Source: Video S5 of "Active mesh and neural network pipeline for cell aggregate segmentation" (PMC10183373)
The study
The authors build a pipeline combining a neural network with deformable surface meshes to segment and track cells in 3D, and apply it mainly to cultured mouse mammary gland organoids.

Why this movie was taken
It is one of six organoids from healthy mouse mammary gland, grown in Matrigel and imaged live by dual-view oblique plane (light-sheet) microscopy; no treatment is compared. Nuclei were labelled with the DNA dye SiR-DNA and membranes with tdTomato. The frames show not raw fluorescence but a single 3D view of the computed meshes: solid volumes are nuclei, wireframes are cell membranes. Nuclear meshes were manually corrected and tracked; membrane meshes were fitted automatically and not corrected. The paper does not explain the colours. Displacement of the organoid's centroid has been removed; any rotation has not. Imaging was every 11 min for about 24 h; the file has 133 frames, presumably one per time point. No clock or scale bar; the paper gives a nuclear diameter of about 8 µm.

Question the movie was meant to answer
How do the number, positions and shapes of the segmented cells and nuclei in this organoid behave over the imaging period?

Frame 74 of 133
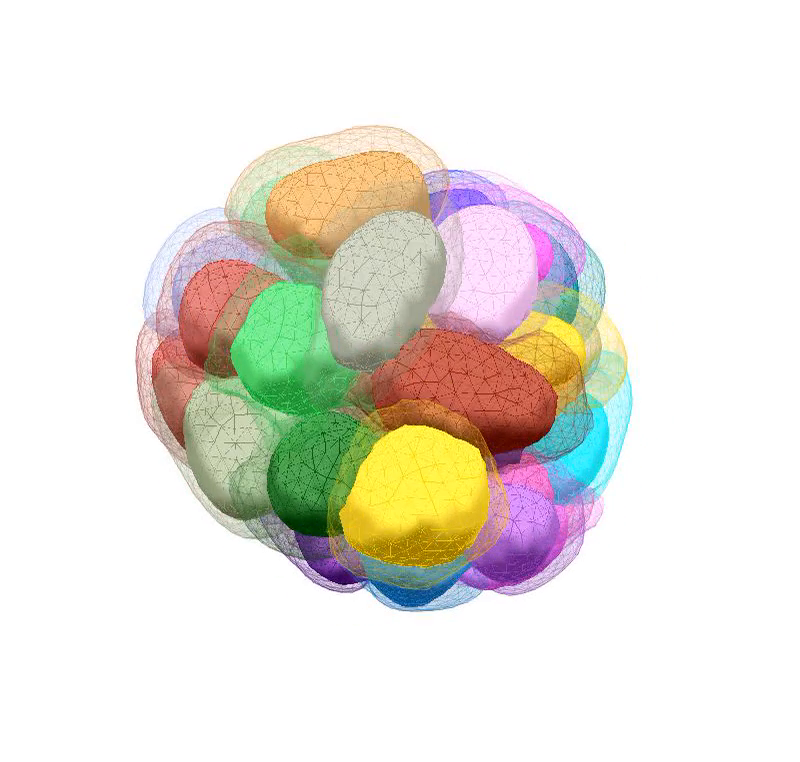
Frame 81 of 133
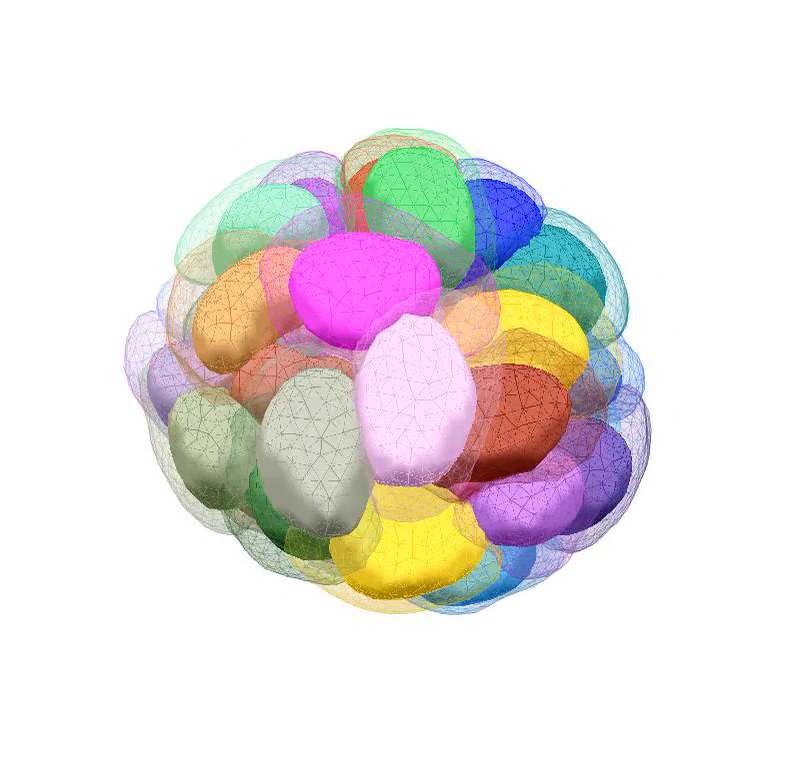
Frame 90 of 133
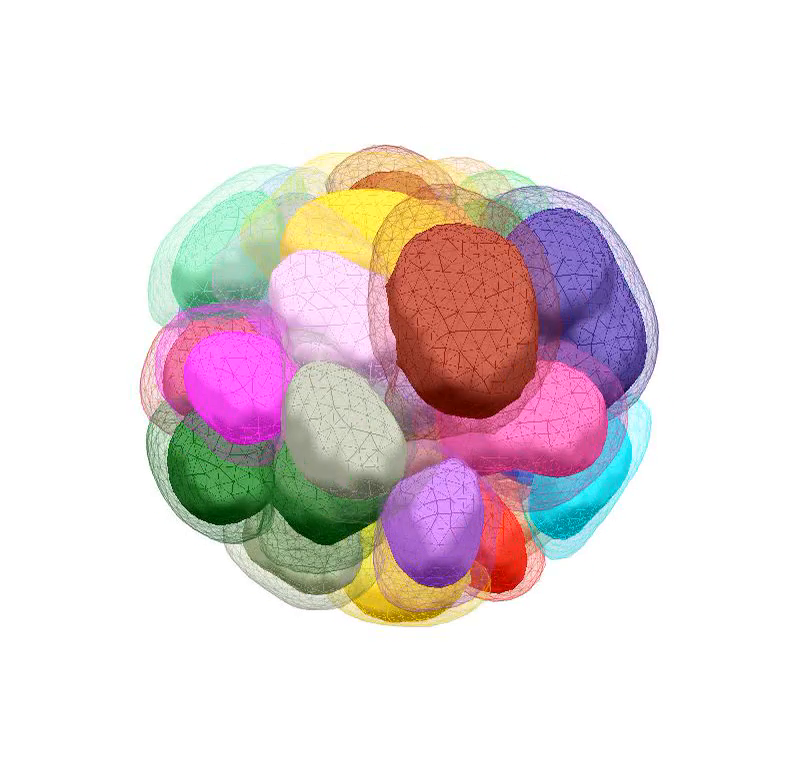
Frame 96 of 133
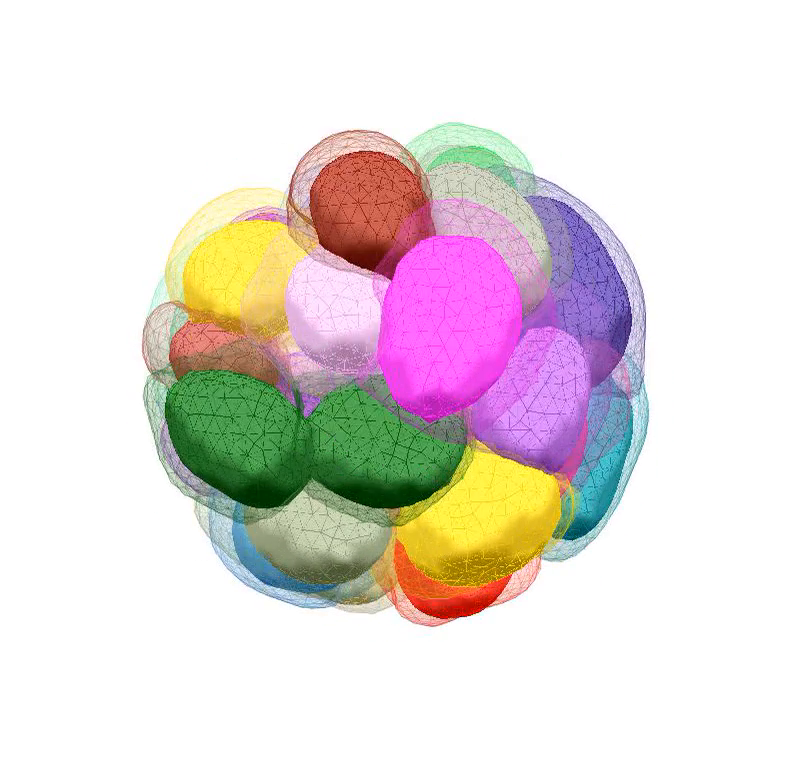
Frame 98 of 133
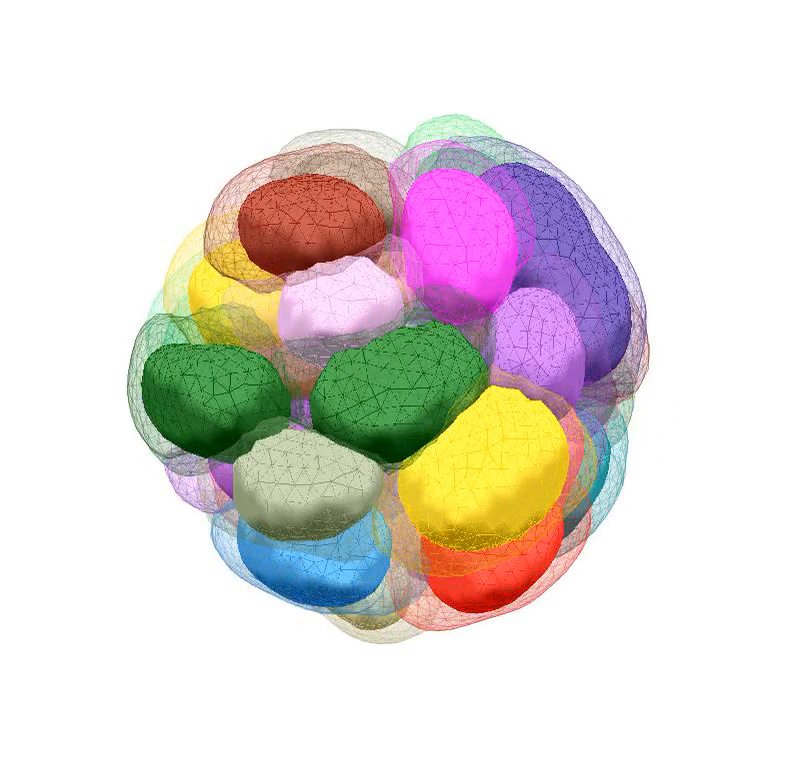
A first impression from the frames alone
A cell dives beneath two neighbours and resurfaces on their far side with its nucleus restored. At frame 76 a surface nucleus is flattened into a crosswise bar. By frame 80 two nuclei moving the other way cover it. At frame 81 a nucleus with the same identity shows on the far side of the pair, and by frames 83-87 it is large, smooth and superficial. If it is one cell, it passed under two neighbours and returned to the surface in about an hour, shifting by up to about a nuclear width between frames 80 and 81. This resembles intercalation in three dimensions, not turning. Actomyosin crawling through yielding cadherin contacts is a guess, because neither is labelled.

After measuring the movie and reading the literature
Cell seems to slip under two neighbours
In a computed 3D view of one living mouse mammary organoid, a surface nucleus is covered by two neighbours and a nucleus of the same colour comes up on their far side within about 20 to 30 minutes, most likely one cell passing beneath them, although the decisive step is hidden from view.

The decisive test, following this nucleus in raw 3D data through frames 79-82, cannot be run: the movie contains only rendered meshes. What follows rests on one event in one organoid.

Mammary cells in this small cluster do not simply turn together as a ball. Near the centre of the visible face, a rust-coloured nucleus lies at the surface as a crosswise bar. Grey and pale-pink nuclei then come over it, and a rust nucleus surfaces on their far side. The first reader saw this correctly, but burial is shorter than an hour: uncovered area is 13,590 px at frame 79, zero at 80, 5,401 at 81 and 15,197 at 83, or 20-30 min.

Simple turning is unlikely. Between 80 and 81 pink, grey and magenta move left and down while rust goes right. A rotation fitted to nine neighbours leaves them within 46 px but misses rust by 94-143 px. The view there is close to radial, so cover probably reports depth, though depth was not measured.

Is it one cell? Probably, at about 70%. The colour is identical before and after, nothing rust is visible at 80 where the nucleus appears at 81, and the step, about 0.5-0.7 um/min, lies in the upper part of the published displacement distribution. Against this, the nucleus's right edge stays at 466-489 px from 76 to 80 and then jumps to 571; I withdraw my earlier claim of a gradual slide. Large displacements are what the authors use to find tracking errors, the bar could lie hidden at 81, and colours are reused. A label swap keeps about 22%.

Does it repeat? Once more in this organoid, with roles reversed: at 59-68 the pink nucleus passes under the rust one, visible through its membrane in most frames. In three other organoids, 23 inspected candidates gave no clear pass, with a screen that also missed this second pass. No general claim follows.

The source paper reports fast nuclear motion but, in the passages searched, no exchange between layers. Fig. 2E shows inner as well as outer nuclei in this organoid at 8 h; Fig. 5E shows it only before and after the event. Intercalation between layers is already described for mammary cultures; what remains new is the brief down-and-up pass in a rotating cluster. Cause is untested: active dive or climbing neighbours, actomyosin, cadherin and a 'restored' nucleus all lie beyond these data.

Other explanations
1) Track-label swap: the bar stays buried and another nucleus emerges carrying its label. About 22%. For: all the displacement falls in the single hidden interval; outlying step; bounding-box tracking with manual correction; the bar could be hidden at 81. Against: no second nucleus visible at the exit site at 80, same colour, step within the upper part of the published displacement distribution, about 0.5-0.7 against a tail to about 0.9 um/min, and an independently visible pass of the same kind earlier.
2) Viewing angle or solid rotation only. About 4%. For: perspective view of a rotating object. Against: opposite motion of adjacent nuclei and failed rotation fit, central position.
3) Mesh or segmentation error, including an unrecognised mitosis behind the bar shape. About 4%. For: paper reports nucleus segmentation failures around mitosis; no raw images here. Against: smooth bar over several frames and one large nucleus afterwards.
4) Neighbours climb over a passive cell: a version of the best reading, not separable here.

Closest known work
Nearest opened: PMC10112963 (keyword passages), mouse mammary organotypic culture; its introduction says intercalation between cell layers serves tube elongation, citing Ewald 2008, Huebner 2016, Neumann 2018. Same: mammary epithelial cells change layer. Left as new: only a brief down-and-up pass in one small rotating cluster. PMC5983037 (Neumann 2018) and PMC2773823 (Ewald 2008) were tried but not available. PMC10903482 (opened, keyword passages): human mammary organoids, collective back-and-forth and rotational motion; no layer crossing in the passages returned. PMC3744077 (abstract opening only): non-directional radial intercalation of zebrafish deep cells; different tissue. PMC7373425 (opened by keyword): light-sheet tracking of mouse mammary acini; nothing on exchange in the passages returned.

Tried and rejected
Withdrawn: a gradual rightward slide before the jump (40 against). Weakened: 'no remnant of the bar at 81', since its predicted place is behind grey and pink; reddish membrane edge at 80, of uncertain owner. Rejected: the brown strip right of pink as rust membrane, since the yellow cell's membrane explains a similar strip at 79. mmc11 as second view: other face. First screen gave no output, probably a time-out; the second recovered 79 to 82 but missed 59-68 and gave colour-reuse and rim candidates, so no rate is quoted; most of the 12 main-movie candidates were not examined one by one. Loose red masks merge rust and salmon nuclei at 77-79. Spliced or duplicate frames: consecutive differences at 76-83 are 9.0-12.3, typical of the movie, no zero or spike.

